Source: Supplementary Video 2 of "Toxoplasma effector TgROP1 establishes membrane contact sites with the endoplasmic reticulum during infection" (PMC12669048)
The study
The authors ask which parasite and host proteins are involved in close contacts between host organelles and the vacuole in which the intracellular parasite Toxoplasma gondii lives. They use a fluorescent contact sensor, CRISPR screening, live imaging, electron microscopy and proteomics in cultured human cells.

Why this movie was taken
It is part of examining where the host protein VAPA, an endoplasmic reticulum (ER) membrane protein, is found during infection. A live human foreskin fibroblast stably expressing wild-type VAPA tagged with GFP (shown in grey/white) is infected with Type I Toxoplasma. The red objects are presumably the parasites; the caption does not name the red marker. Single panel, spinning-disk confocal, one image every 6 min, 30 frames. The printed clock runs from 00:15 to 03:09, which fits hours:minutes at that interval; the paper describes the times as after infection. Scale bar 5 µm.

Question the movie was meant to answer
How is GFP-VAPA distributed in the host cell over the course of infection, and does its distribution change, and if so when and where?

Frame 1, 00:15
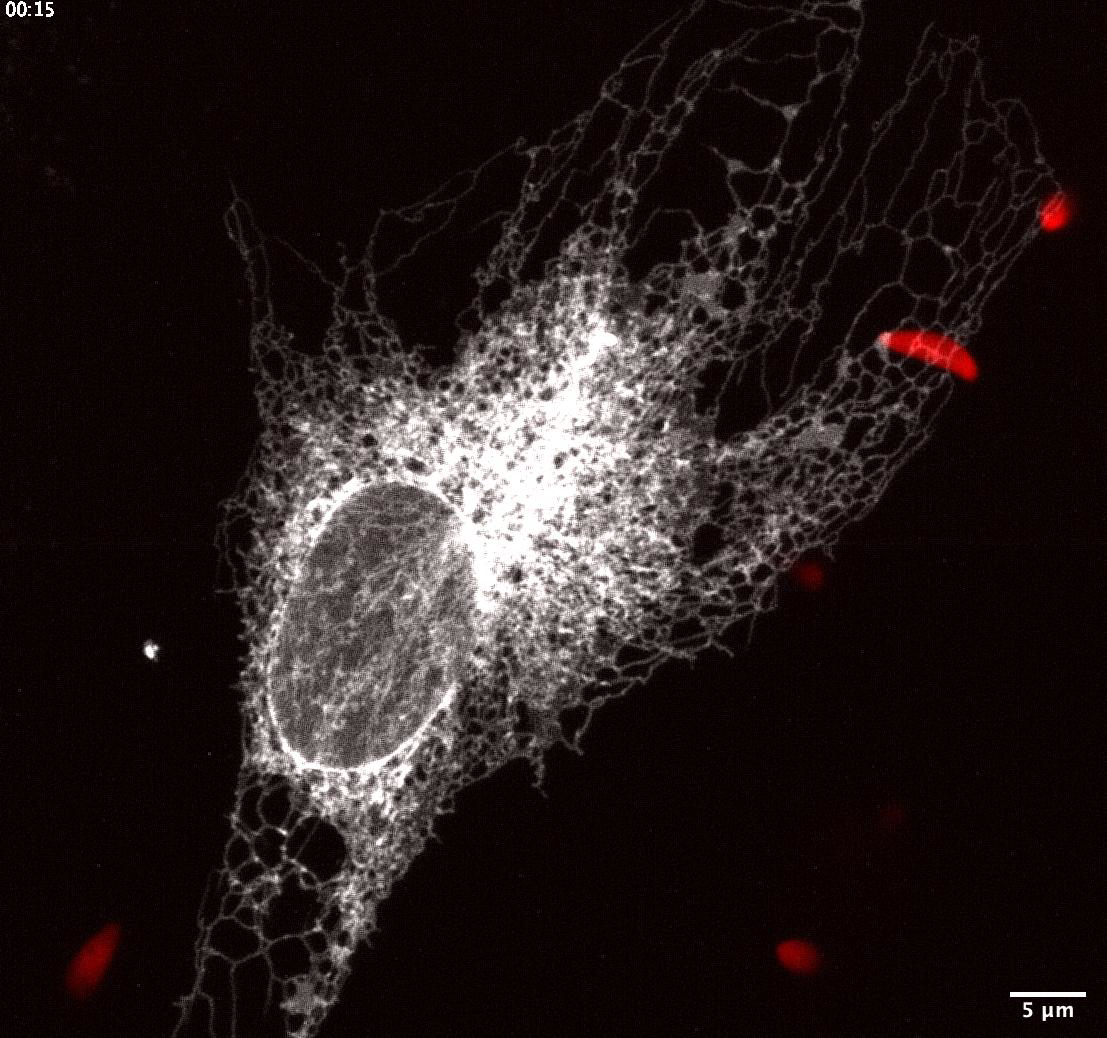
GFP-VAPA marks the ER of this living fibroblast, a continuous membrane system running from the nuclear envelope to the cell edge. VAPA is a tail-anchored ER protein whose cytosolic MSP domain is known to bind FFAT motifs on partner proteins, tethering the ER to other organelles and supporting lipid exchange. Toxoplasma invades by pushing into the host plasma membrane, which becomes the vacuole membrane. That vacuole largely avoids fusing with host endosomes and lysosomes, yet host ER comes to lie close against it. The experiment asks whether VAPA is recruited to that interface, and when.

At 15 min, VAPA has an ordinary ER distribution: a bright nuclear rim, dense perinuclear membranes where the cell is probably thickest, and peripheral tubules joined at three-way junctions with a few small sheets. A crescent-shaped body about 7 µm long, the size of a single tachyzoite, lies within the peripheral network. Tubules cross it as an open mesh, without a continuous VAPA rim, so there is no clear enrichment yet. One plane cannot establish whether this parasite is already inside or resting on the cell. Another touches the far tip of the network, and the rest lie outside the labelled ER, so they serve only as bystanders for now.

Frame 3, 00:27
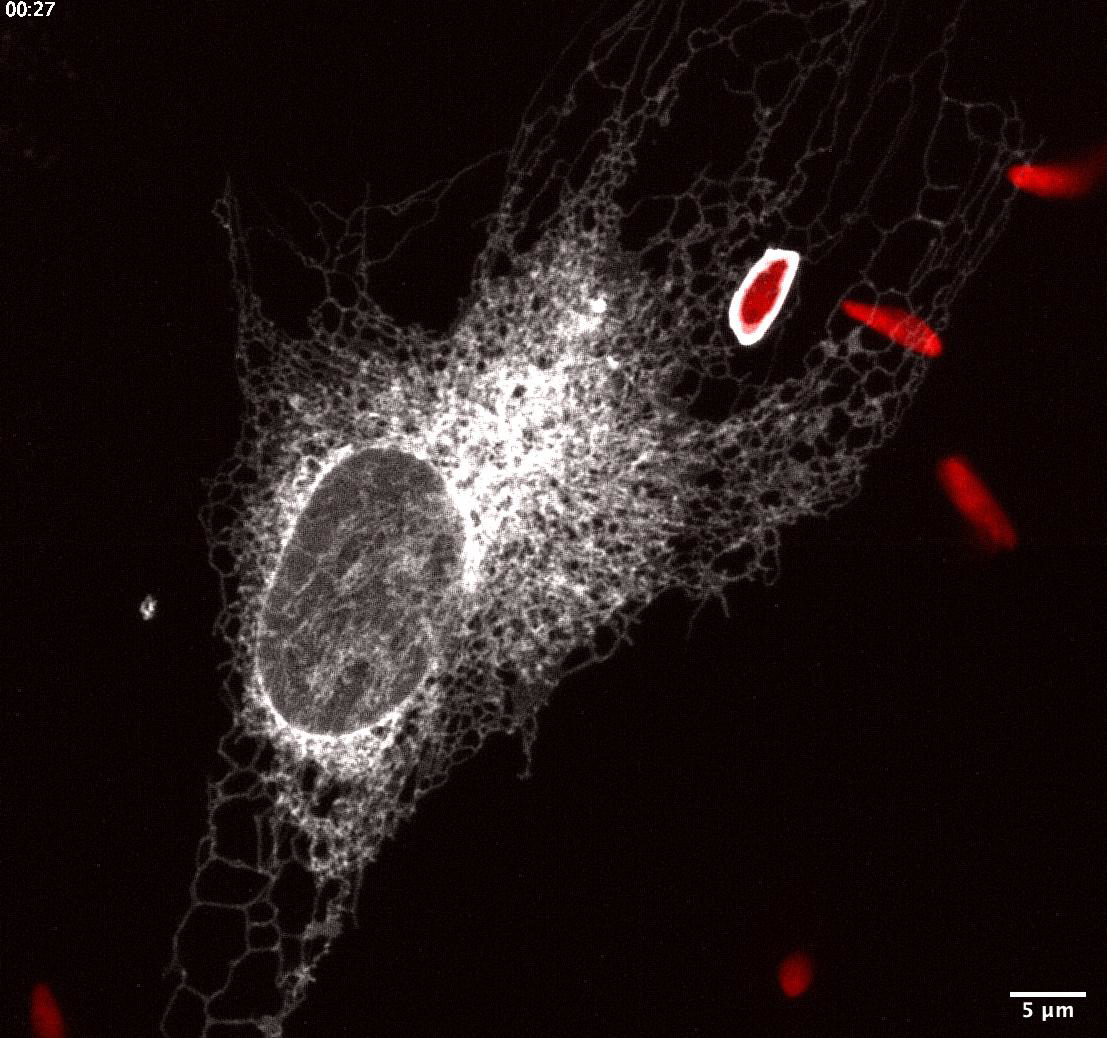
VAPA has been recruited around one vacuole, and quickly. At 21 min a newly arrived tachyzoite lay at the edge of the dense perinuclear ER, with tubules crossing it and only a small VAPA spot at one pole. By 27 min what is very probably the same parasite, now turned, is enclosed by a continuous VAPA rim brighter than most of the perinuclear ER. Invasion is known to take under a minute, so entry and recruitment could both fit in this gap, though entry itself was not seen.

Six minutes is too short for new synthesis to be likely. Existing VAPA probably diffuses through the connected ER and is trapped at the vacuole, perhaps by a parasite protein that binds its MSP domain. Layered ER wrapping could also brighten the rim; a general ER marker would distinguish these.

The crescent-shaped parasite seen at 15 min still has no rim under the same mesh, so proximity to ER is not enough. It has probably not invaded.

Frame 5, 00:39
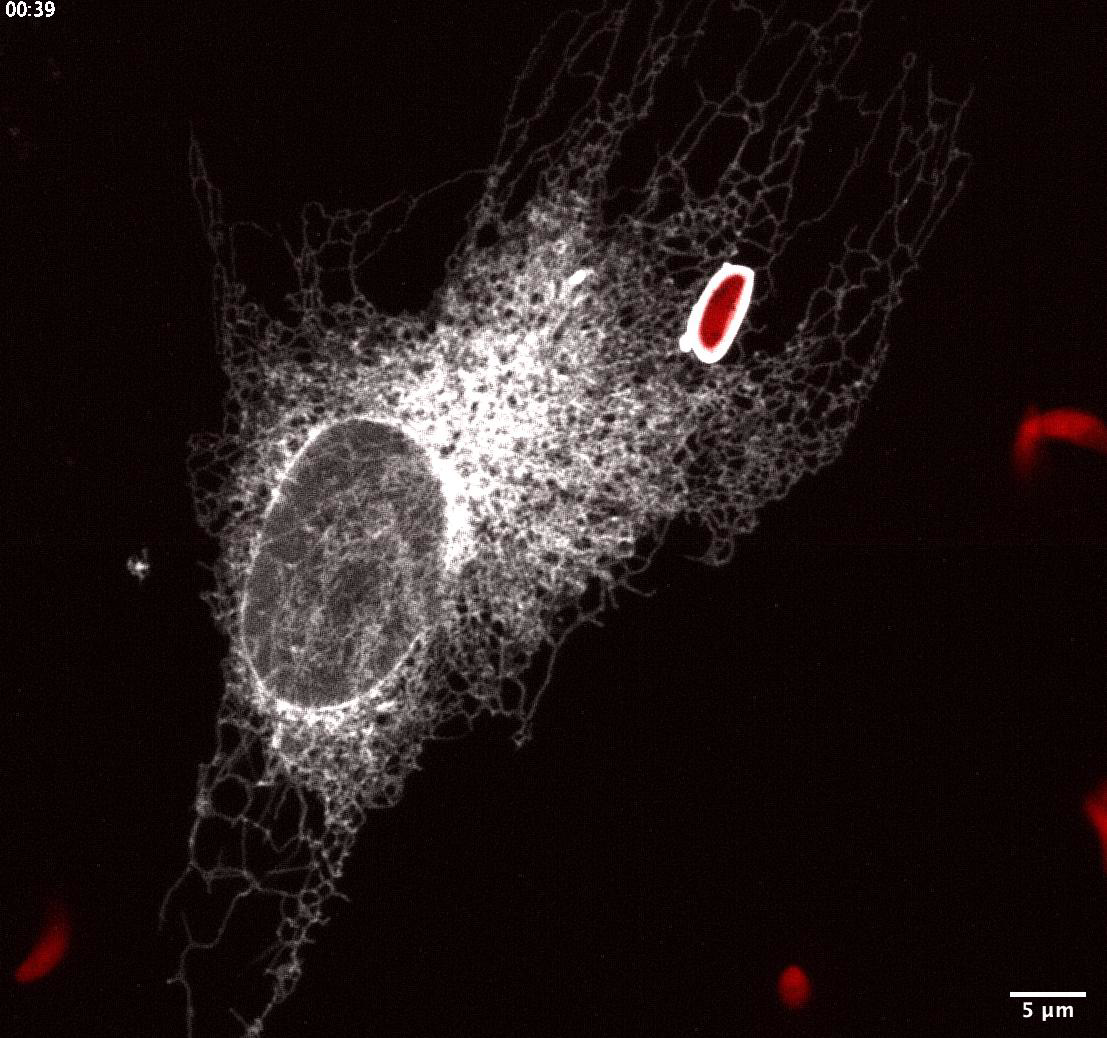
The vacuole keeps its VAPA coat, so recruitment has become a stable association rather than a brief response to entry. The rim stays continuous through 33 and 39 min and looks somewhat thicker by the end, but it is saturated in display, so further VAPA loading cannot be judged. A small VAPA knob appears at the pole nearer the nucleus by 33 min and persists, perhaps a fold of attached ER or a local tether cluster. The surrounding ER keeps its network and dense perinuclear pool, suggesting that one vacuole captures only a small share of the cell's VAPA.

The vacuole also ends roughly 3 µm closer to the nucleus, with denser ER now beside it. Host transport, ER tethering or reshaping of the cell could each bring it inward.

The crescent-shaped parasite remained uncoated at 33 min and is gone by 39 min. This strengthens the view that it was extracellular and that VAPA accumulation requires more than overlap with the ER.

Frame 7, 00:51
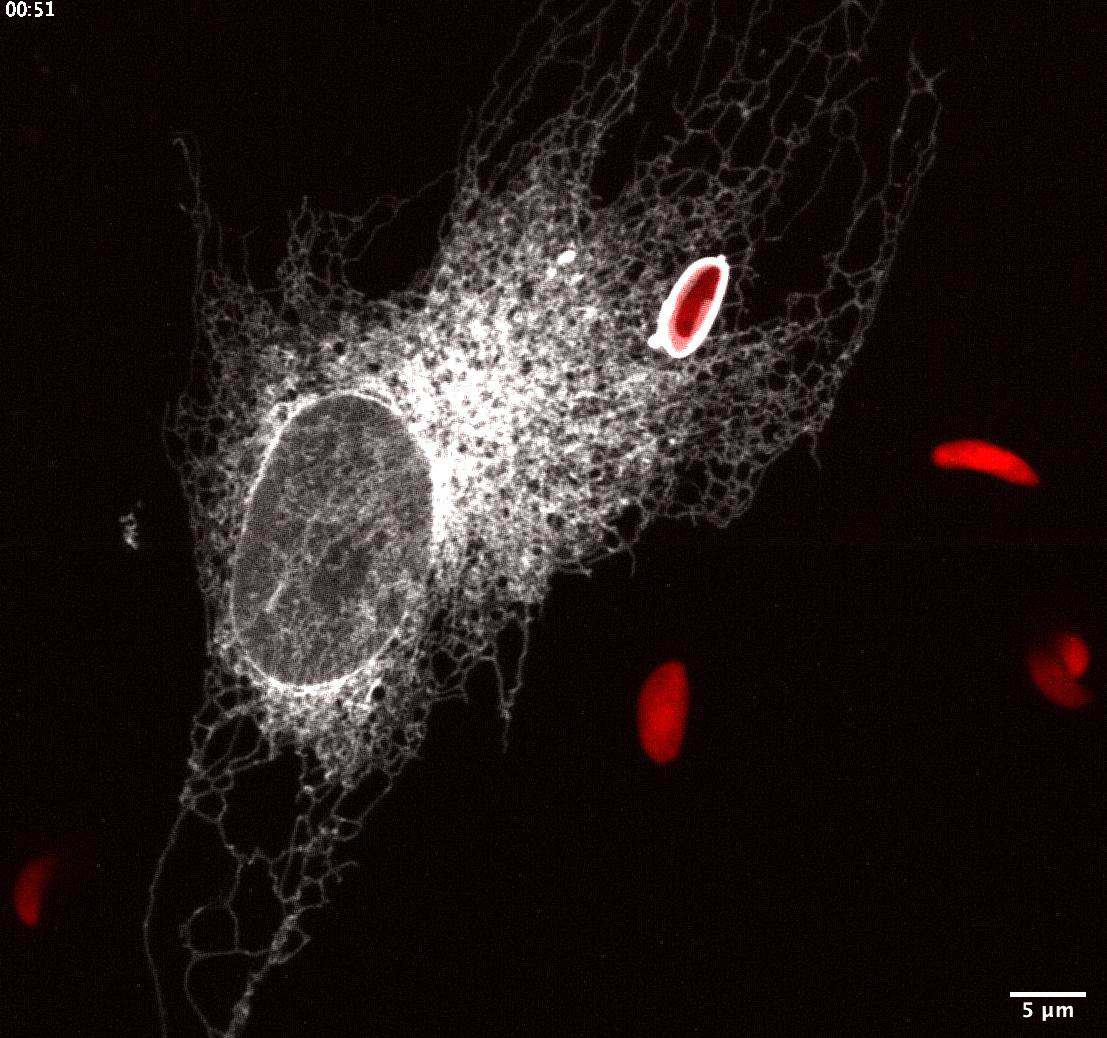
The VAPA coat has now persisted for at least 24 minutes, which favours continued retention at the vacuole over a transient response to entry. The rim is still complete and the knob at its nuclear-facing pole remains. VAPA signal also begins to overlap the parasite, first along one side at 45 min and then more broadly near the nuclear pole. VAPA-bearing ER may be spreading over the vacuole's face, but a slight tilt through the focal plane would look the same.

The vacuole comes about another 1.5 µm closer to the nucleus, but the neighbouring cell margin shifts inward with it, and the nucleus itself drifts by a similar amount. Cell reshaping therefore explains this movement better than independent transport.

A small, bright VAPA body without parasite signal also persists in the ER and becomes more compact, perhaps stacked ER, so not every bright VAPA structure is a vacuole coat. The uncoated parasites beyond this cell's ER cannot test recruitment, because no GFP-VAPA is visible around them.

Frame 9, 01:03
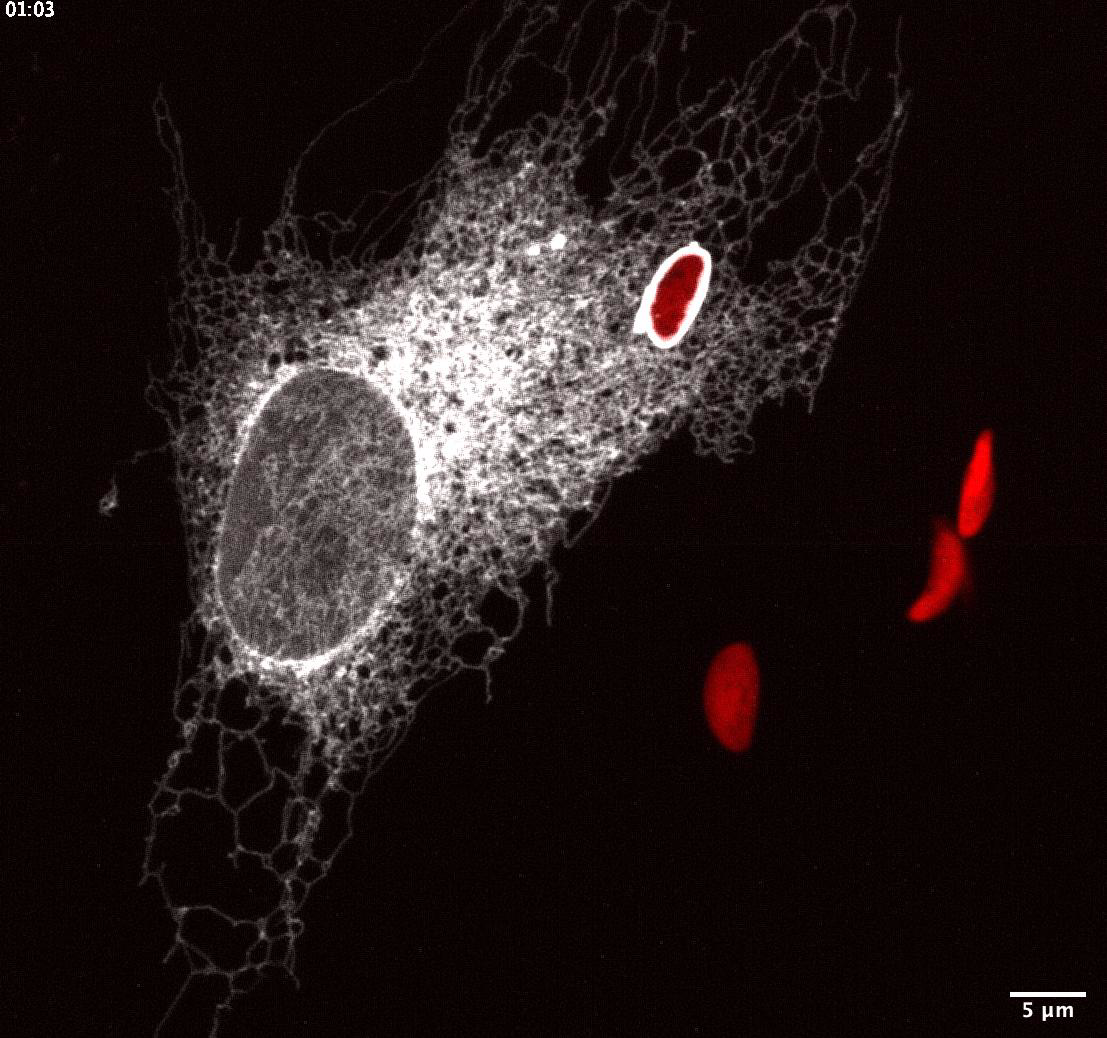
The vacuole keeps its VAPA coat while the host cell shifts and remodels around it, so the ER association withstands movement of the surrounding network. The rim is still complete at 57 and 63 min, now at least 36 min after it first appeared, and the nuclear-facing knob persists as a short, pointed spur, perhaps where ER tubules join the coat. The VAPA overlap on the parasite has disappeared by 57 min, which weakens my earlier suggestion of ER progressively spreading over the vacuole's face and favours a brief tilt or focal shift.

The nucleus shifts by about 2 µm and the vacuole by a little over 1 µm in the same general direction, so the gap between them barely changes, while peripheral tubules rearrange and part of the ER margin draws inward. This further supports whole-cell movement over directed transport of the vacuole.

Beyond the labelled ER, several parasites turn and change position between frames, as motile extracellular tachyzoites would, whereas the coated one keeps its orientation. One uncoated parasite behaves differently: since 45 min it has stayed within a few micrometres while turning slowly and becoming broader. It may already be inside a cell that makes no visible GFP-VAPA.

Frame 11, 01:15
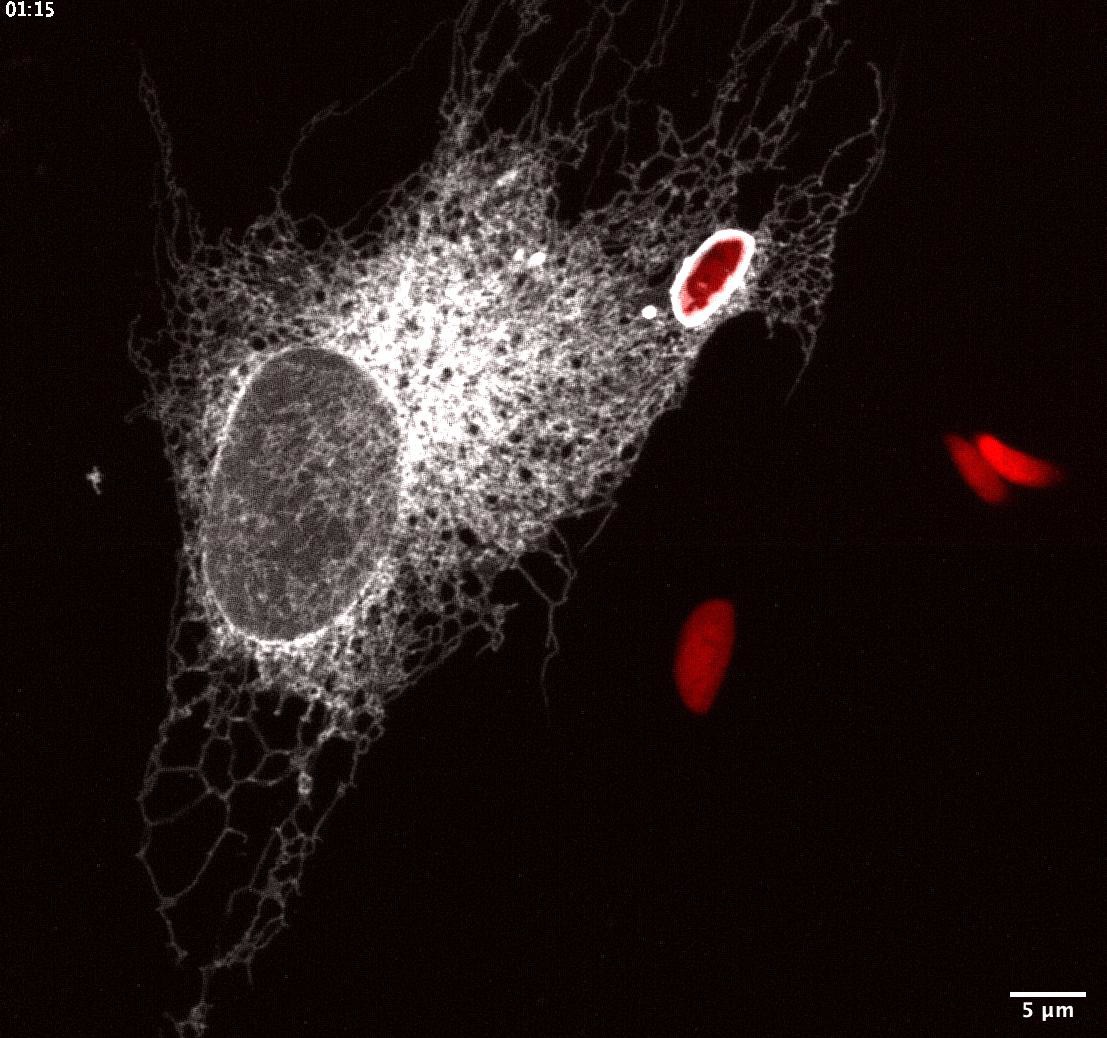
The vacuole keeps its VAPA coat, now for at least 48 minutes, but apparently loses the knob. The knob rounds up on the coat by 69 min; by 75 min it is gone and a compact VAPA body of similar size lies about 1 µm away. The body sits almost where the knob was while the vacuole has moved off, so the knob was probably anchored in the surrounding ER and left behind. A link outside the focal plane, or a separate ER body, remains possible.

The ER lobe beside the vacuole withdraws mostly by 69 min, leaving its margin close to the coat. The vacuole then turns and ends about 3 µm farther from the nucleus, which shifts the other way. Whole-cell movement cannot explain this step; local ER or cytoskeletal forces probably contribute, perhaps also pulling the knob free.

VAPA signal overlaps the parasite again, first along one side, then at the nuclear-facing pole, fitting a tilt of the turning vacuole better than steady ER spreading.

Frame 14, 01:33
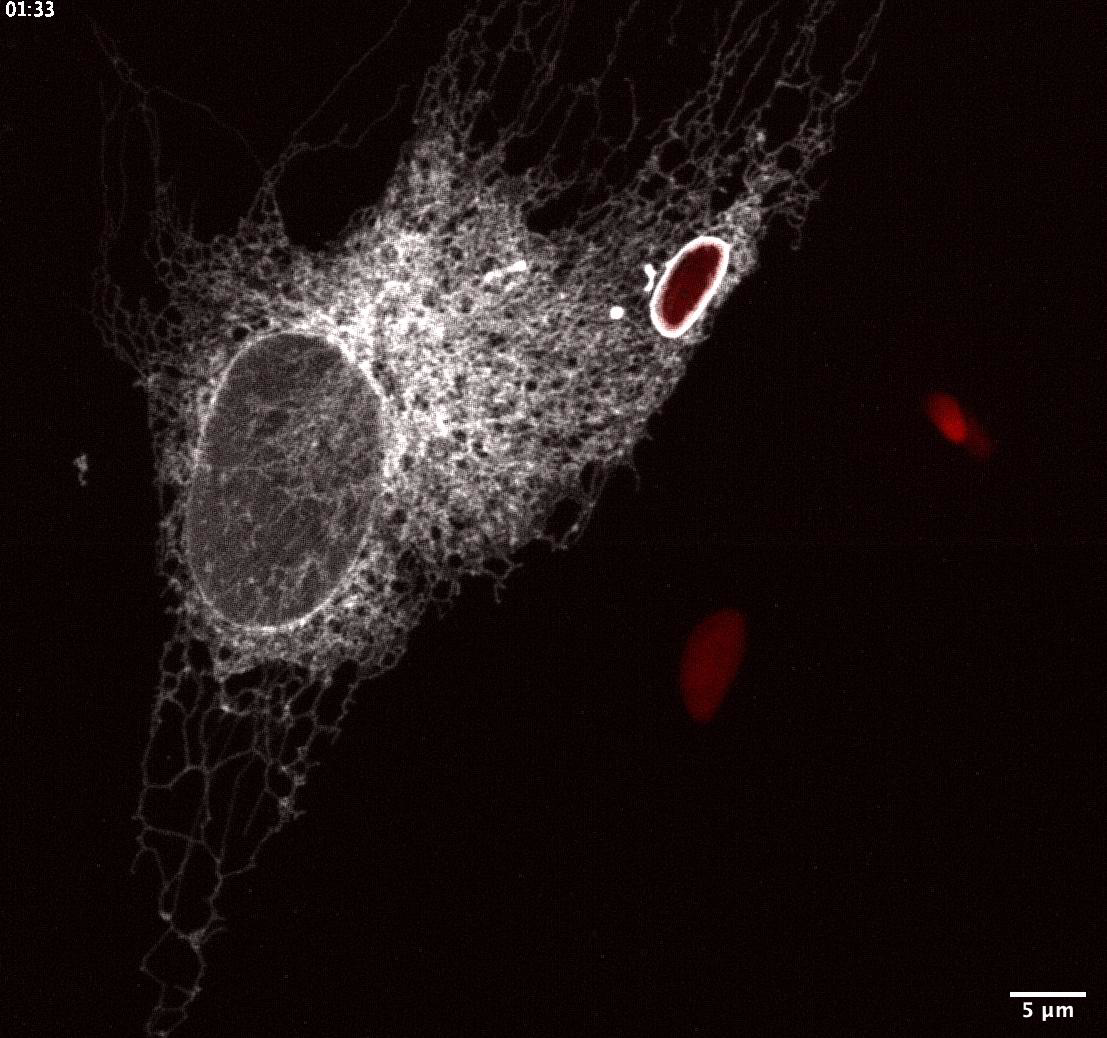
The vacuole keeps its VAPA coat, now for at least 66 min, while a second VAPA-rich projection forms beside it. A small bump on the nuclear-facing flank at 81 min becomes a hooked projection by 87 min, and by 93 min it appears separated from the coat by a narrow gap. This repeats the knob's apparent separation, so coat-associated ER may be folding outward and partly detaching. Tubules outside this plane could still connect them. Stacking of ER by the tagged VAPA is another possibility, since an ER body far from the vacuole also lengthens into a rod.

The earlier round body persists in the ER, drifting in the same general direction as the vacuole. The ER margin straightens along the vacuole's outer side, and long tubules below it give way to a shorter, looped fringe, yet the coat stays closed.

VAPA overlap on the parasite fades by 93 min, again favouring tilt. Between 87 and 93 min the ER, the nuclear region and every parasite, coated or not, dim in one step while the ER stays just as sharp. This is a change in acquisition or display, so the coat's thinner look at 93 min is not evidence that VAPA is leaving and the dimmer parasites are not evidence of damage.

